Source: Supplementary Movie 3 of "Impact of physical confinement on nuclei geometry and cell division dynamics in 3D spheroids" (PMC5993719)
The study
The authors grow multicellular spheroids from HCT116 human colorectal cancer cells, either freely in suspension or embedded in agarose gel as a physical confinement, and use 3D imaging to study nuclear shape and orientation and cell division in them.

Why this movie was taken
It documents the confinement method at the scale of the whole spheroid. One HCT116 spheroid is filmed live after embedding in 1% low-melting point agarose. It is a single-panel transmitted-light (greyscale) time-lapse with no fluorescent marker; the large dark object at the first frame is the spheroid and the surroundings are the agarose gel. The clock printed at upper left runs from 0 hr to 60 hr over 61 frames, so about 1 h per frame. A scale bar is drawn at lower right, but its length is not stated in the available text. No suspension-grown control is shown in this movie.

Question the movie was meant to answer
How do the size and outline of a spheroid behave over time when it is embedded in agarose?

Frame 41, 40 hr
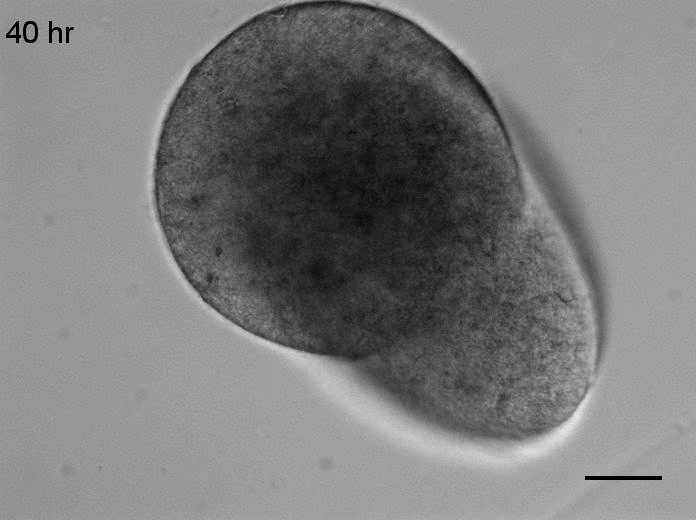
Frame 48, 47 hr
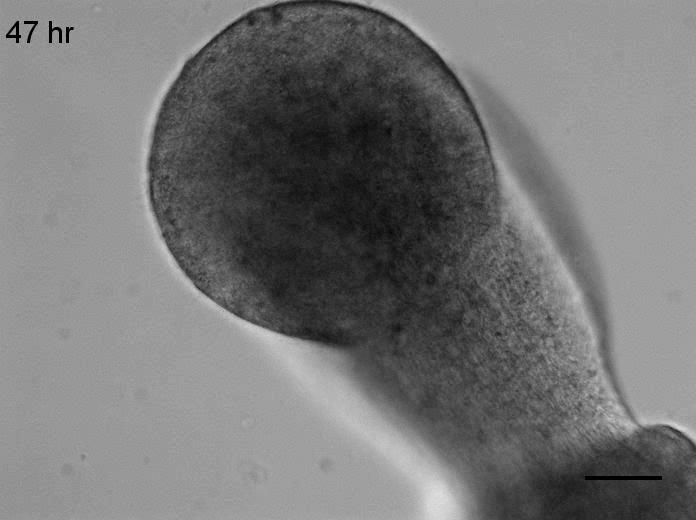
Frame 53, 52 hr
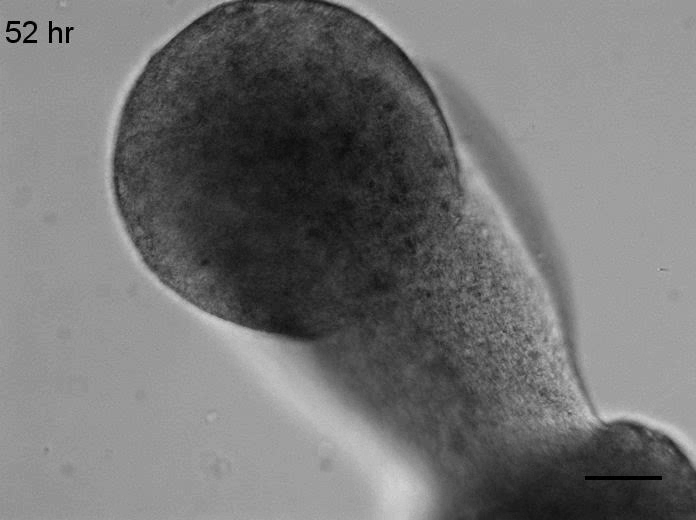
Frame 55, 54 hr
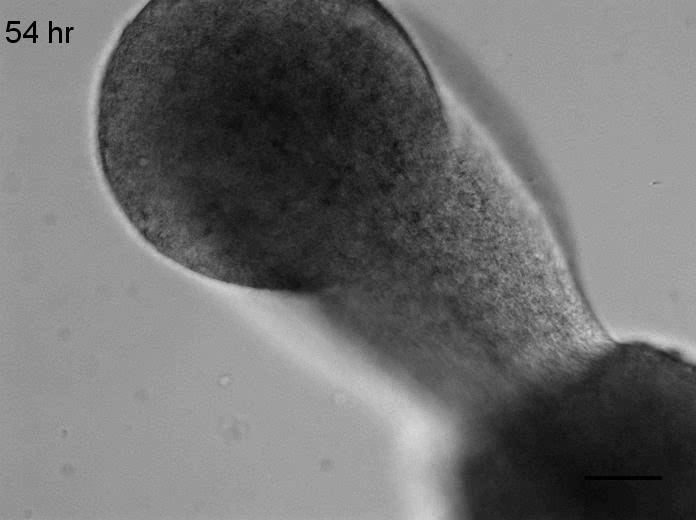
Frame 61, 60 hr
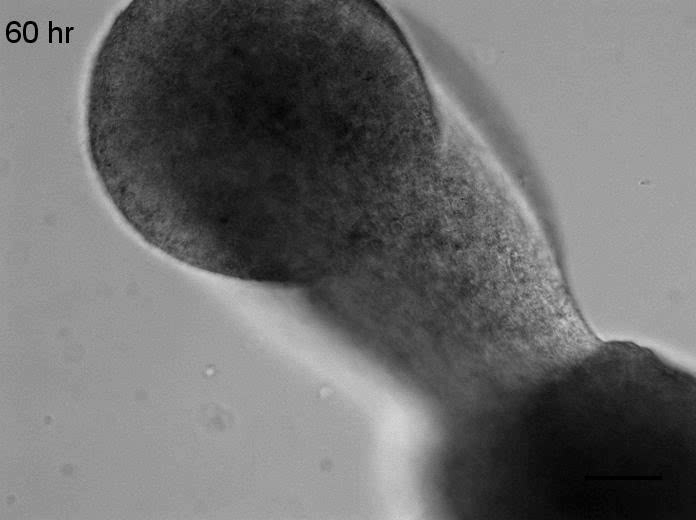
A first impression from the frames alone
Tissue keeps streaming through the stalk while the main mass barely shrinks, suggesting division nearly balances outflow. Seen: a dark body at the neck appears to move down the stalk by more than one scale bar between 47 and 51 hr, at roughly 0.3 scale bar per hour and without obvious slowing, while the main mass loses only about 1% of its width. Inference: if that body moves with the surrounding tissue through a stalk about two bars wide, outflow would be a couple of percent of the main-mass volume per hour, the same order as the growth rate in the first day. The confined mass might then act as a steady source feeding the less confined head. Body identity, depth and flow profile are uncertain.

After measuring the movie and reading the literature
Burst tumour spheroid keeps pushing out tissue
In one filmed tumour spheroid that burst its agarose gel, tissue kept sliding out through a stalk for at least 15 hours, first fast while the trapped part shrank and then slower at nearly constant size; whether cell division supplies the later flow was not tested.

When an HCT116 spheroid bursts its agarose, what drives the tissue that leaves? The first reader saw a dark body slide down the stalk and proposed that division in the trapped mass nearly balances outflow. The decisive test, a cell-cycle block with labelled nuclei, cannot be done on this unlabelled movie of one spheroid; two other movies opened show no breakout.

The body is real. It moves 100 px, 1.3 scale bars, in four hours, close to the claimed rate. Texture around it moves with it in two of four intervals; the other two are unreadable. A synthetic shift was recovered exactly and distant frames gave weak peaks. Drift is far smaller than the motion.

Two points need correcting. The body does not slow, because it is entering the neck, but the stream does: about 38 px/h at 44-47 h (noisy), 25 at 47-51 h and 18 at 54-60 h, relative to the core. And the main mass barely shrinks only in the chosen window. It lost 11.5% of its volume from 43 to 47 h and 2.2% in the next four hours, then about 4% more during field jumps at 52-54 h. From 54 to 60 h it held steady, though with its top rim out of view.

The best reading has two phases. Around 43-44 h the bulge passes a faint line and emerges as a dark head. Recoil of stretched gel then adds to the flow. Later, deflation fades yet tissue keeps leaving, so upstream volume must be produced. Growth was 2.7% per hour before rupture. For a round stalk 200 px wide, flux is 5.7% per hour early and 3.0% late, near growth plus deflation (about 5.5 and 2.7).

That match is weak evidence. A flat or narrower stalk brings the late flux down to 0.9-1.9%, and tumours in agarose can be oblate (PMC4114546). The reference frame is uncertain by 3-5 px/h. Near-constant size with outflow implies production by conservation, and transmitted light cannot tell division from swelling. Elastic discharge alone is less likely late on, but not excluded.

The source reports rupture and rapid deformation in text and Fig. S2; no flow was found. The nearest opened result is sudden protrusion of DLD-1 spheroids in agarose (PMC9266885). What is left as new is the measured stream and its slowing, in one spheroid: a new case of a known kind. Light-sheet tracking of nuclei with a cell-cycle block should decide.

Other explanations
1. Elastic discharge alone. Against: outflow of about 18 px/h at 54-60 h without measured shrinkage. For: second radius drop at 52-54 h, partial rim view afterwards and unseen depth. As the main cause after 48 h 0.2; as contributor before 47 h about 0.75.
2. Cell swelling on pressure release instead of division. For: confined spheroids relax on removal from PDMS devices (PMC3848935 abstract). Against: more than 12 h is long for simple swelling (inference). Untested here. 0.2.
3. Pulling by the head or active migration. Agarose is non-adhesive (established knowledge); no single-cell tracks. 0.1-0.15.
4. Body sliding on the surface or misidentified. Against: moves with its surroundings in 2 of 4 intervals, the other 2 unreadable; continuous appearance. 0.07.
5. Drift. Wall texture shifts about 5-7 px and the mass centre 11 px over 47-51 h against 100 px for the body. Below 0.02.

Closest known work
Nearest opened: PMC9266885 (passages): DLD-1 colorectal spheroids in 1-2% agarose grow concentrically to 48 h, then a protrusion forms within about 1 h and cell masses build around it, with a video. Same: system and sudden protrusion. Differs: read as a phenotype change under compressive stress; area and circularity only. Left as new: tissue speed through the stalk, its slowing, and main-mass deflation then near-constancy.
PMC5993719 (source): same event, gel rupture, no flow.
PMC4114546 (passages): oblate tumours in agarose, no gel cracking detected; a reason to doubt a round stalk.
PMC3848935 (abstract passages only): relaxation on release from PDMS.
PMC2364140 (passages): AT2.1 spheroids resume free growth after agarase.
PMC2645686 (abstract only): stress restrains spheroid growth.
Leads from memory, unreadable and ids unverified: Delarue 2016, growth-driven outflow of yeast (tried PMC5022770); Alessandri 2013, cellular capsules (tried PMC3773746).

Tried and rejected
Single-window velocimetry gave scattered vectors in the stalk, so correlations were averaged. A printout of the first version failed. Several averaged bins still gave no peak or stray values, above all at 44-48 h. Background phase correlation is unreliable because fixed camera dust dominates. Bright-patch tracking failed. Whole-outline revolution volume underestimates the fitted sphere before rupture (ratio 0.85-0.92), so it is used only as a growth rate. No exact repeated frames. Searches on rupture, capsule escape, outlet flow and bursting found no matching flow measurement.

